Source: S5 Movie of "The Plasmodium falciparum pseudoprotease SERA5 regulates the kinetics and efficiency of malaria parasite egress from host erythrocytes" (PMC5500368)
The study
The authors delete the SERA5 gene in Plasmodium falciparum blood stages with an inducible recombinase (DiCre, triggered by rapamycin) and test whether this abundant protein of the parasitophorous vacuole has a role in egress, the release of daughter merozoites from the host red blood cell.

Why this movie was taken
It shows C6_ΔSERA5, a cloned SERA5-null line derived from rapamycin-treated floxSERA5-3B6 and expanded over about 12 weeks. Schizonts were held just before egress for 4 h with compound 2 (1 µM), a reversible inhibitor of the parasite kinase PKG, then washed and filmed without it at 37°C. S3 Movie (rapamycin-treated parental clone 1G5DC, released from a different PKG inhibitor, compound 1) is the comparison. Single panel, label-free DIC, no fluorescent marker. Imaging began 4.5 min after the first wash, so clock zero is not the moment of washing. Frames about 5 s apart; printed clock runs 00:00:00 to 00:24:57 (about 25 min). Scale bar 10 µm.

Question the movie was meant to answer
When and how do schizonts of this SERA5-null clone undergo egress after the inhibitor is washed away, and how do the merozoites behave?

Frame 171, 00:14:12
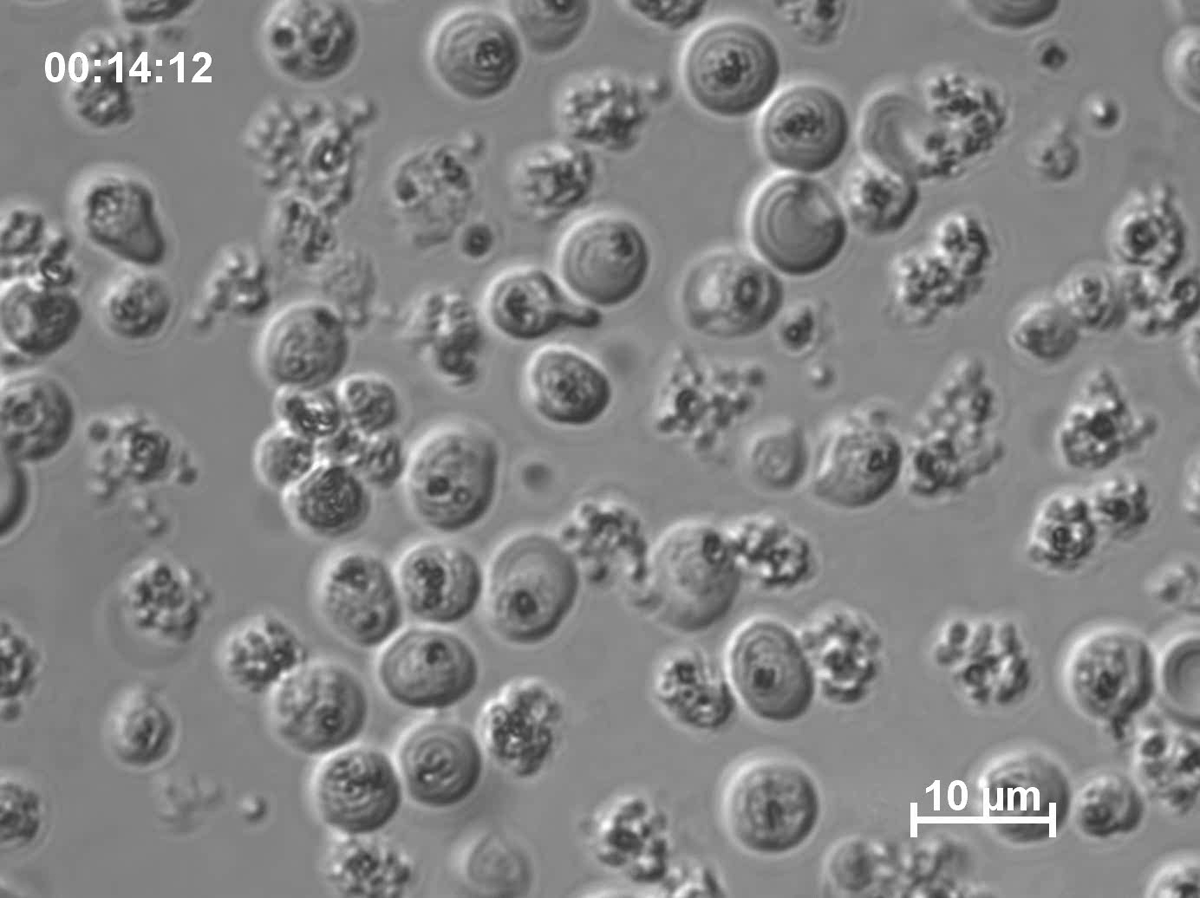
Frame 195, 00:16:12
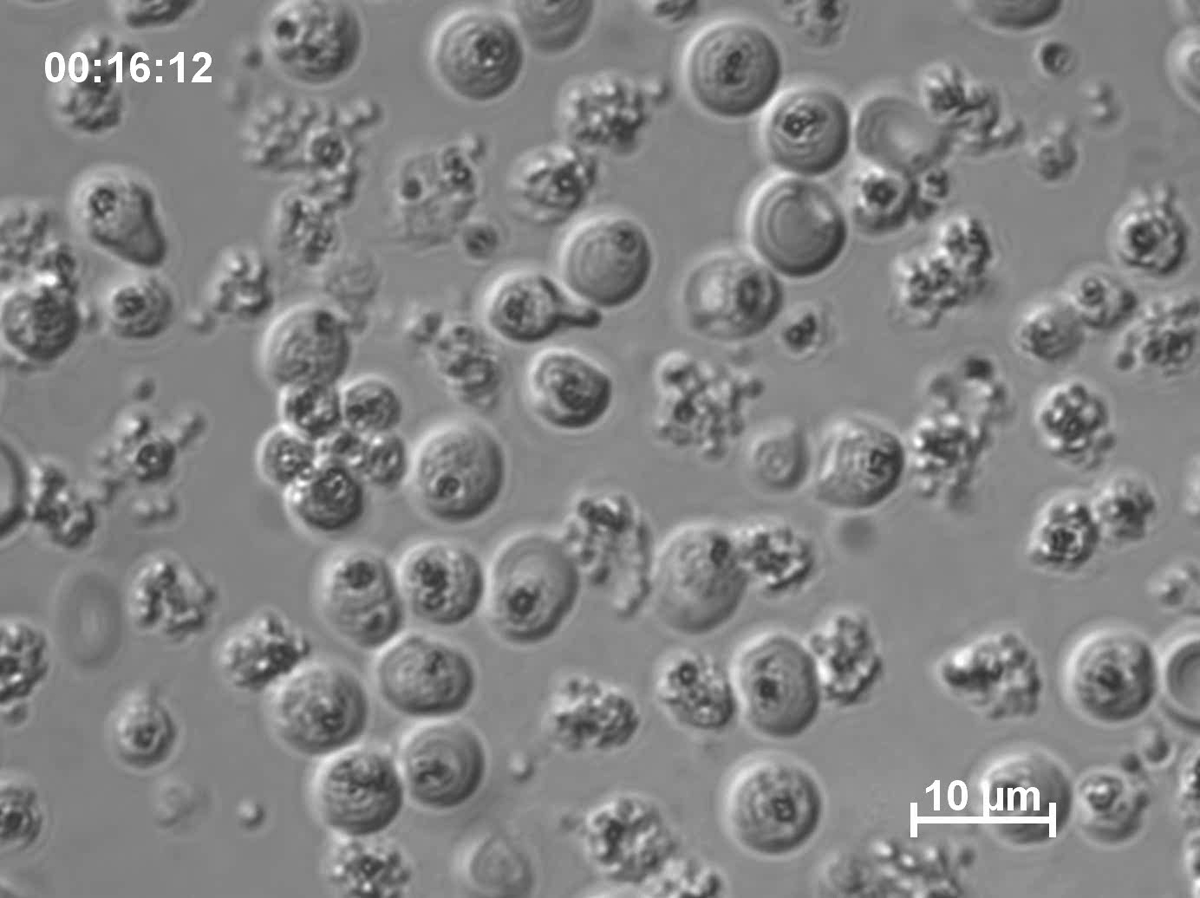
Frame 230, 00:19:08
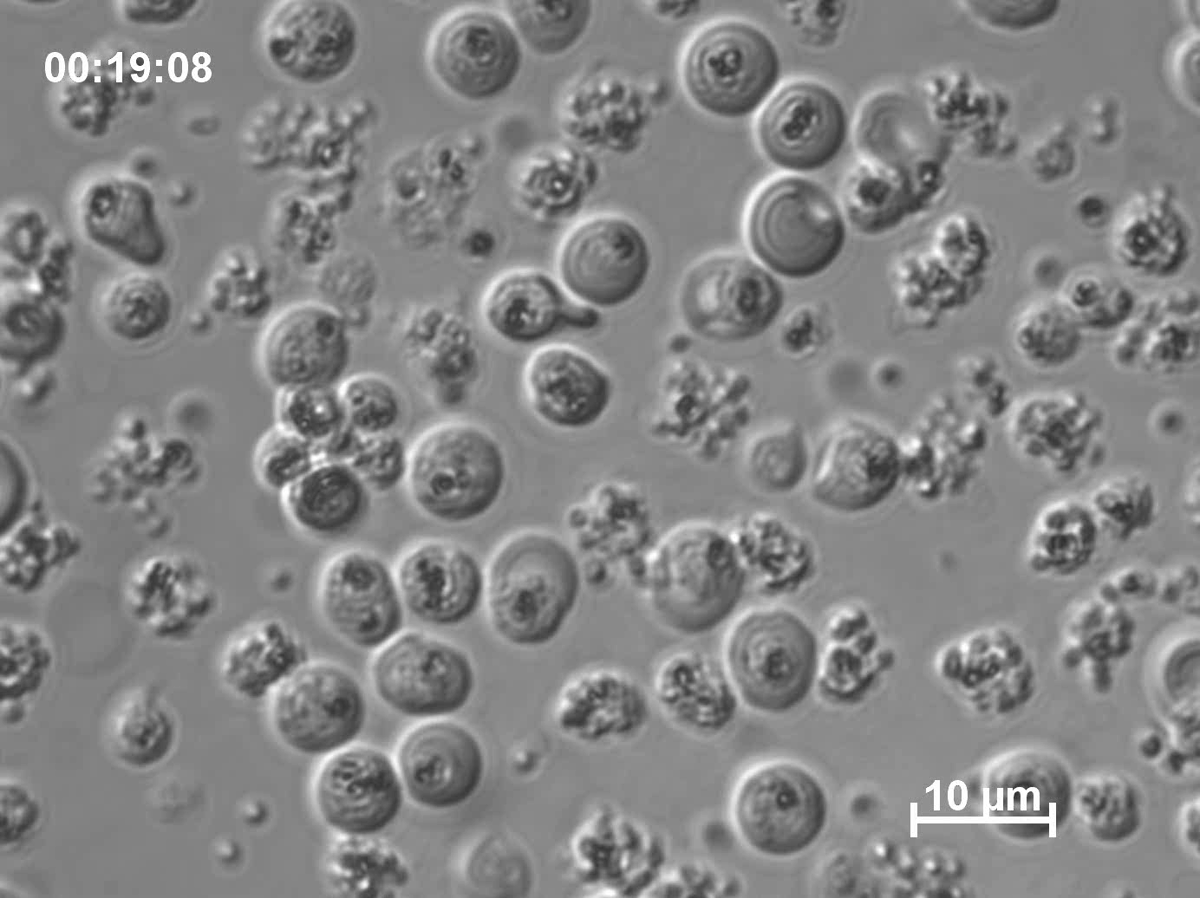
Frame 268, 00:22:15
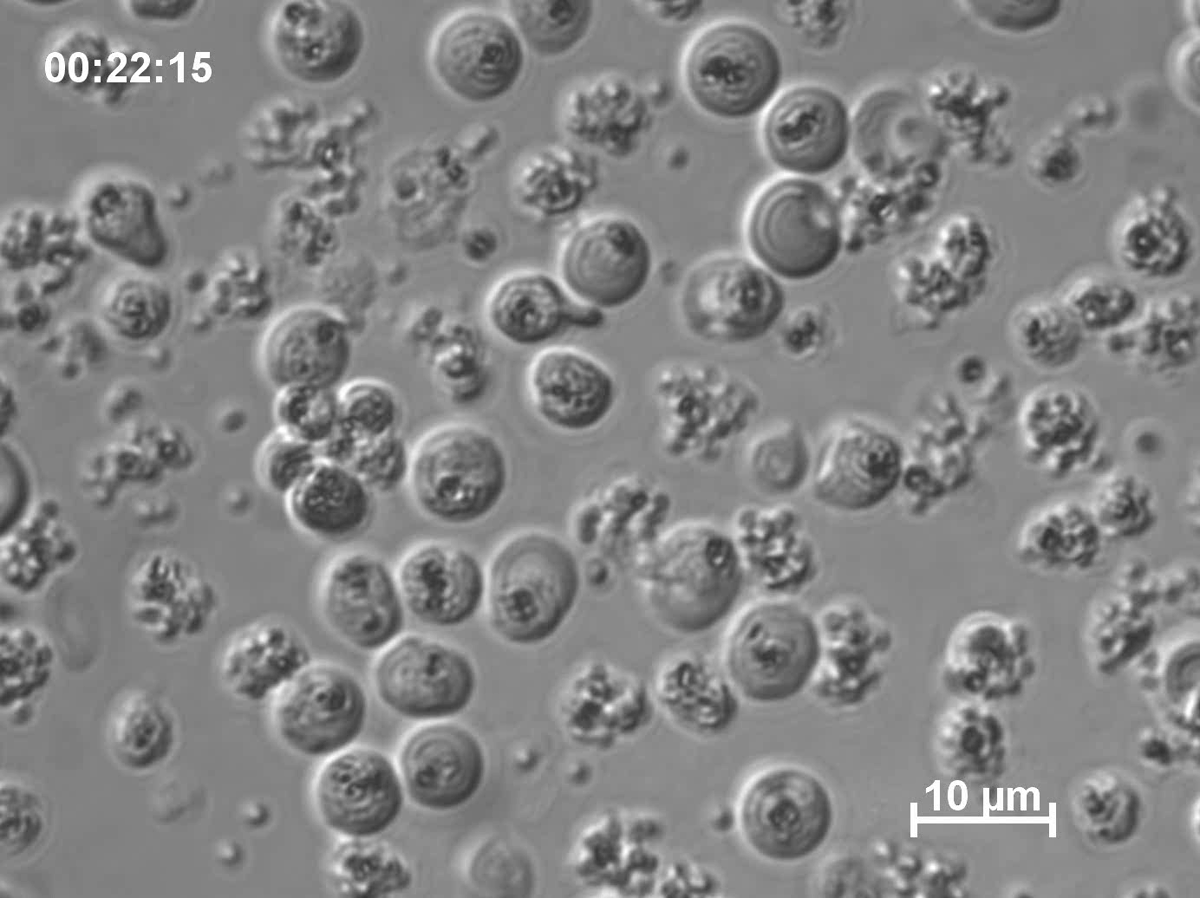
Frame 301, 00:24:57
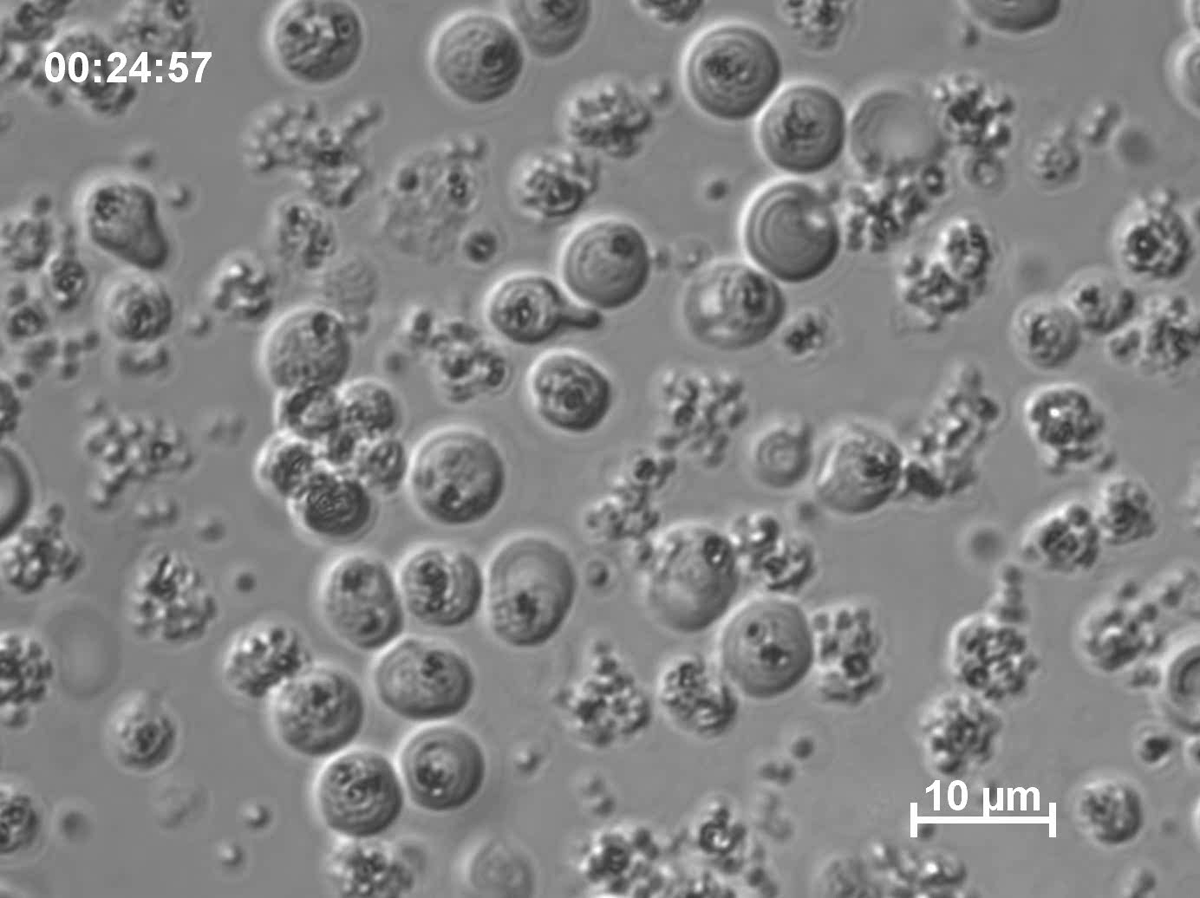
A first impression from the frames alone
A thin, pointed veil attached to a merozoite cluster that never opens. Seen: a faint triangular flap projects below the lower lobe at 00:19:18 and is still there at 00:24:57; weaker fuzzy material lies at the same edge early in the movie. The cluster keeps its two lobes for the whole 25 min while other broods loosen. Inference: this could be a remnant of PV or host membrane binding the merozoites, the most direct visible candidate for the tether. Secreted material or a stuck red cell fragment is also possible.

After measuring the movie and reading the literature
Torn membrane scrap beside a malaria parasite cluster
A faint membrane-like flap about 2-3 µm wide really does hang from one clump of newly released malaria parasites, but it is most likely the torn host-cell membrane that the authors already showed clinging to such clumps, and the movie does not show that this flap holds the parasites together.

The tests that would settle the tether idea, a membrane label and a mechanical cut, cannot be run on this movie. What follows concerns one flap on one cluster.

When a malaria schizont bursts, its host red cell membrane tears and the merozoites normally scatter. Without SERA5 the tear is early and incomplete, and the brood lingers as a clump. The first reader saw a thin pointed veil on one clump and asked whether it might be the tether.

The veil is real. It sits below the lower lobe, about 2-3 µm across, and stands well above background in 20-frame medians. It is older than reported: a fuzzy fringe is there from about the first minute and takes its straight-edged, pointed form at about 17.3-18 min, when edge contrast rises from about -3.5 to -9.5. The cluster's focus is steady then, but a nearby cell sharpens, so focus may contribute. The tip follows field drift in y, yet before about frame 200 the fringe shifts and reshapes sideways by half a micrometre or more. The lower lobe keeps its area (22-26 µm²), but the whole two-lobed cluster grows about 18%, close to the 23% of one comparison cluster, and a gap opens at the end. 'Never opens' is too strong.

Most likely the flap is torn host membrane. A second burst cell in the field unfolds into a larger pleated sheet. The authors stained host membrane with wheat germ agglutinin and showed fragments on SERA5-null clusters (S2C Fig), showed phalloidin-labelled remnants (Fig 5C), and drew incomplete rupture in Fig 8. Earlier DIC work found such fragments easier to see with time (PMC1885441). Host and vacuole membrane cannot be separated here.

The tether role is untested and poorly supported. Only 2 of 7 inspected sites show a sheet. Of the two informative comparisons, one cluster stays compact with no visible flap, and the largest sheet carries few merozoites. Membrane pressed flat against merozoites could escape DIC, so the authors' general trapping idea is untouched. No second pointed flap was found in 5 other movies, but only S4 could be judged well; looser remnants in S4 and the S7 control show that remnants are not specific to the null.

Verdict: a sound observation of something whose nature the source paper already reports. What is left as new is one unlabelled change of shape at about 17.5 min. Interest is low.

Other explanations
Vacuole membrane rather than host membrane: 10-15%. For: parasite-derived membranes also occur at release sites. Against: S2C shows host membrane on clusters. Not separable without a marker.

Separate ghost or red cell fragment that drifted in and stuck: about 8%. For: flow in the early frames, and the fringe's early shift relative to the cluster. Against: no arrival seen; present within about 1 min.

Secreted or precipitated material: about 3%. Against: straight edge and sharp corner late on.

Optical fringe, compression or focus artefact as the whole explanation: under 3%; the flap is asymmetric and persists for minutes. Focus as part of the late sharpening: open.

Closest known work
Nearest: PMC5500368 (source, opened). Same: host membrane left on SERA5-null clusters, shown with WGA, and trapping proposed. Differs: does not follow one flap in label-free DIC. Left as new: only the single unlabelled change of shape at about 17.5 min.

PMC1885441 (opened, passages): DIC release sites with merozoites, digestive vacuole and labelled red cell and parasite membrane fragments, better seen later; normal release.

PMC4608996 (opened, passages): MSP1 truncation, abortive rupture with merozoites trapped in the partly ruptured cell; different gene.

PMC8167364 (opened, passages): restates transient containment of SERA5-null merozoites in residual membranes; residual vesiculated ghosts after egress.

PMC4233320 (abstract opening only): inside-out vesiculation of red cell membranes.

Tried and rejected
Focus artefact: excluded as the whole cause, not as a contributor (nearby cell 1.54 to 1.95). Drift jump: none at the change (2.2-2.8 px). Repeated frames: none. Rigid flap-cluster motion: not upheld before about frame 200. 'Cluster never opens': upheld for the lower lobe only. Automatic veil detector by faint-dark pixels: failed on its positive control (target flat at 4.4-5.1%, others 2-44% from background), so no prevalence is given. Area of an earlier box that first contained an arriving brood ((130,450), 6 to 31 µm²) is not used as evidence of loosening. S7/S8 late medians: display saturated, so absence is not evidence. Anchoring to the glass: not testable. Cluster D not used: may be unruptured.

